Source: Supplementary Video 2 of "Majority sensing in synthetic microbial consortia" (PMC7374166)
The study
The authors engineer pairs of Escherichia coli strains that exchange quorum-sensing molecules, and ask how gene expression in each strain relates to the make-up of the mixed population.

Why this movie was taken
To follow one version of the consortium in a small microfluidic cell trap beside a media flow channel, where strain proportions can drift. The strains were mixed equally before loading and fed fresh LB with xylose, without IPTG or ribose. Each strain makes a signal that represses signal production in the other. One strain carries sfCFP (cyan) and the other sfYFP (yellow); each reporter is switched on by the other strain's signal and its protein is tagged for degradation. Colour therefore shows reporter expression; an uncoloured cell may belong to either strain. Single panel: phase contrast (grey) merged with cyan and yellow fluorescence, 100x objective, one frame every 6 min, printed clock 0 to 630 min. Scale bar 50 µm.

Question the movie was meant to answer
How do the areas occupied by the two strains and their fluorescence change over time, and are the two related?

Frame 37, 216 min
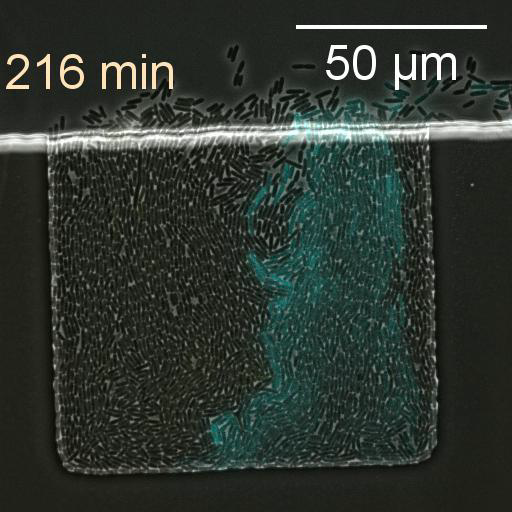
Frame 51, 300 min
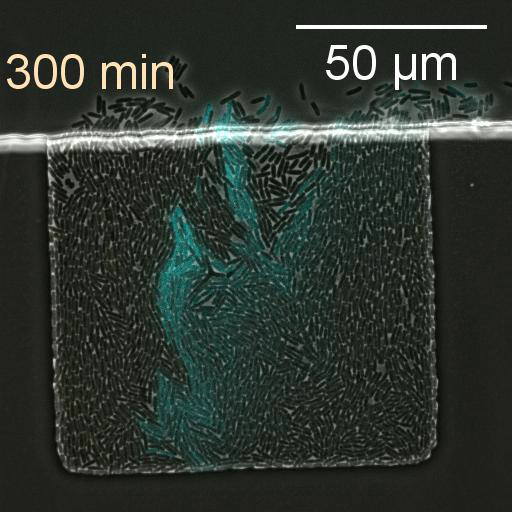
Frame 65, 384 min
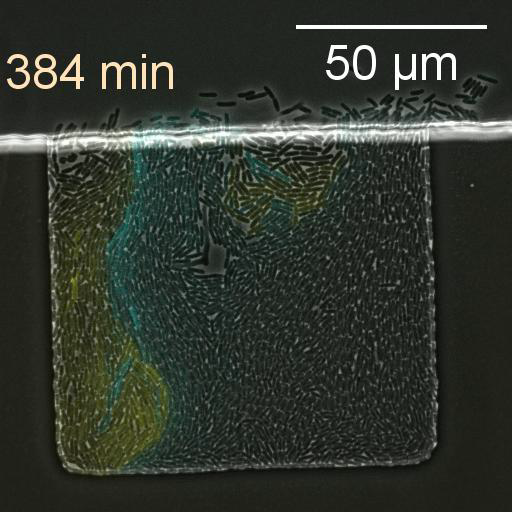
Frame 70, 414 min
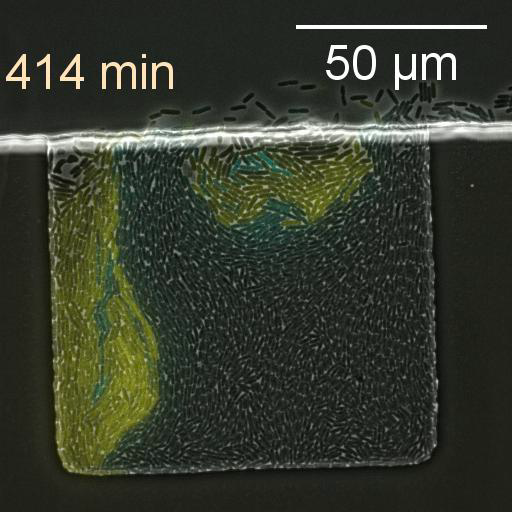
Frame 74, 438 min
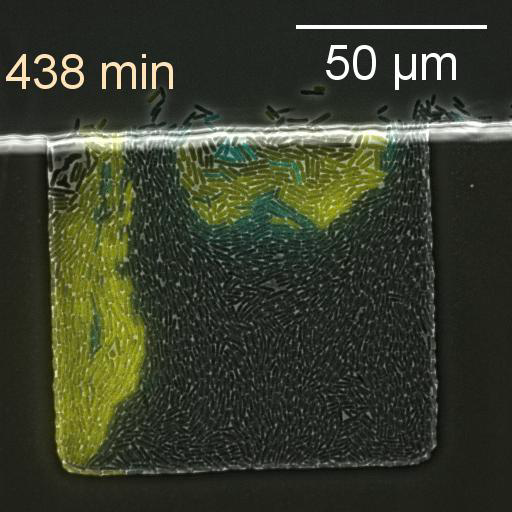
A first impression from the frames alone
SfCFP survives as a thin rim on the strain border, suggesting a signal range of only a few cell lengths. Seen: from about 198 min the interior of the sfCFP strain dims while cells facing the partner stay bright. The flank beside the opposite wall column fades after that column disappears. The notes measured a halving within about 10 µm at 240-300 min. Established: small acyl-homoserine lactones diffuse across tens of micrometres in seconds, so a trap this size might be expected to be nearly uniform. Inference: strong local uptake, degradation, a steep response threshold or contact-linked exchange may confine the response. Lineage or growth-rate differences along the border remain alternatives.

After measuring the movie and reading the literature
Cyan glow persists only near the partner strain
In two of four movies of one two-strain E. coli circuit, cyan cells clearly kept glowing within about 7-20 micrometres of the partner strain while cells further inside went dark, and in two movies of the oppositely wired circuit the yellow strain was instead dark beside its partner.

The observation is real, with a wider rim than first written. As the cyan strain expands across the trap, cells deep inside it lose colour while those facing the yellow strain stay bright. A deep box falls from 18.5 units at frame 34 to the floor of 4 by frame 55, while the brightest partner-facing cells rise from 48 to 66 by frame 52. Bleaching, display scaling or uniform dilution would not do this. Excess cyan halves at 16-20 µm through most of the expansion, 12 µm at 342-360 min and about 7 µm near 380-400 min. The fading right flank is one small event.

Among the four minority-wins movies the rim is clear in two (this one and Video 6), weaker in Video 8 and not testable in Video 7. In Video 6 it narrows from 17 to 7 µm in 84 min and then nearly vanishes although the strains still touch and the partner turns bright yellow. Contact alone is therefore not sufficient. In this circuit yellow makes C4-HSL, cyan's reporter answers it, and cyan's C14-HSL shuts it down.

The opposite circuit is the best available control. There cyan makes C4-HSL and yellow is switched off by it. In both majority-wins movies opened, yellow is dark beside cyan and brighter inward; the half-rise in Video 3 is 5.5-8 µm over 4.6 hours. Strain, colour and sign change as the wiring predicts, which is hard to explain by a border lineage or optical spill.

Some results do not fit simply. Video 6 later has a faint cyan haze at the trap mouth far from visible yellow cells. The main rim dims between frames 52 and 58 before yellow rises much. Video 1 shows cyan graded with distance too, so no difference in range between the two signals is established.

What is seen is a short response range. Why is untested: there is no strain marker, no added-signal or lactonase-free control and no cell tracking. Degradation by AiiA, present on both repressor plasmids, a steep response threshold and carry-over of old protein by moving cells could each contribute.

The paper shows the strip in a Fig. 6b still but plots whole-trap averages and models no signal diffusion. The nearest paper opened, PMC8055654, measured micron-scale ranges for absorbed peptides; PMC7228966 showed distance effects with these signals and AiiA across channels. This is a new case of a known kind.

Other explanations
1. Steep response threshold over a longer signal gradient, without strong degradation (about 40% as a major contributor; overlaps the best explanation). For: the rim narrows as the source weakens. Not excluded.

2. Memory plus growth flow: daughters leave the border and lose tagged sfCFP (about 12% as main cause). For: cells move and proteins take time to clear; no tracking was done. Against: the Video 3 gradient holds for 4.6 h beside one nearly fixed border (1 movie).

3. Open-mouth or nutrient/growth effects on expression (about 5%). For: the Video 6 haze at the mouth away from yellow. Against: rims run the full depth of the trap along the border in the main movie and Video 6.

4. Contact-linked exchange (about 4%). For: 1-3 µm bright spike. Against: 10-20 µm shoulder; rim lost in Video 6 while strains touch (1 of 1 movie where this could be seen). In Video 3, yellow beside thin enclosed cyan streaks stays bright (frame 48: about 80-87), so touching a few partner cells is not enough there.

5. Lineage or border-strain trait (about 4%). Against: toe brightened, right flank faded (1 small event), opposite strain and sign in 2 of 2 majority-wins movies.

6. Optical spill-over, scaling or bleaching (about 2%). Against: outward edge short, rim and interior moved in opposite directions. Glow is wider beside saturated cyan in Video 3.

7. Purely trap-wide majority sensing (about 2%): explains overall decline, not distance dependence.

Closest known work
PMC8055654 (opened by passages), nearest: van Gestel et al. 2021 measured response against distance from a producer-receiver border in microfluidic chambers and found micron-scale ranges for signal-absorbing peptide systems in B. subtilis. Same: trap geometry and the distance test. Differs: peptide uptake, constitutive strain markers; most acyl-homoserine-lactone systems are placed in the non-absorbing, long-range class, though degradation is noted as able to attenuate signals.

PMC7228966 (opened by passages): E. coli consortia joined by 25-250 µm channels, including a C4-HSL/3-OHC14-HSL/AiiA oscillator; distance and AHL degradation shape expression. Differs: separated chambers, not a border inside one packed trap.

PMC7374166 (source, opened): the same movies, whole-trap averages only.

Left as new: a 7-20 µm response range to an acyl-homoserine-lactone partner at a strain border, narrowing over time, with the inverse pattern in the opposite circuit. Reference 38 of the source (Hallway device) was not found in searches and might already show such gradients. Other searches gave nothing closer.

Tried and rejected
First script failed on an import. A distance-transform profile gave unstable exponential fits; row-aligned half-distances were used, and fitted lengths (11-28 µm, main movie) are not relied on because the baseline often hit its bound. The first Video 3 yellow profile was cut by the search window and redone. Flat cyan in Video 3 cannot show a long C14-HSL range: about 0.6 of pixels are clipped. The idea that C14-HSL is uniformly long-range was dropped because of Video 1. Video 7 is too finely mixed. No cell tracking or flow measurement; Videos 4 and 5 not opened; the call limit was reached.

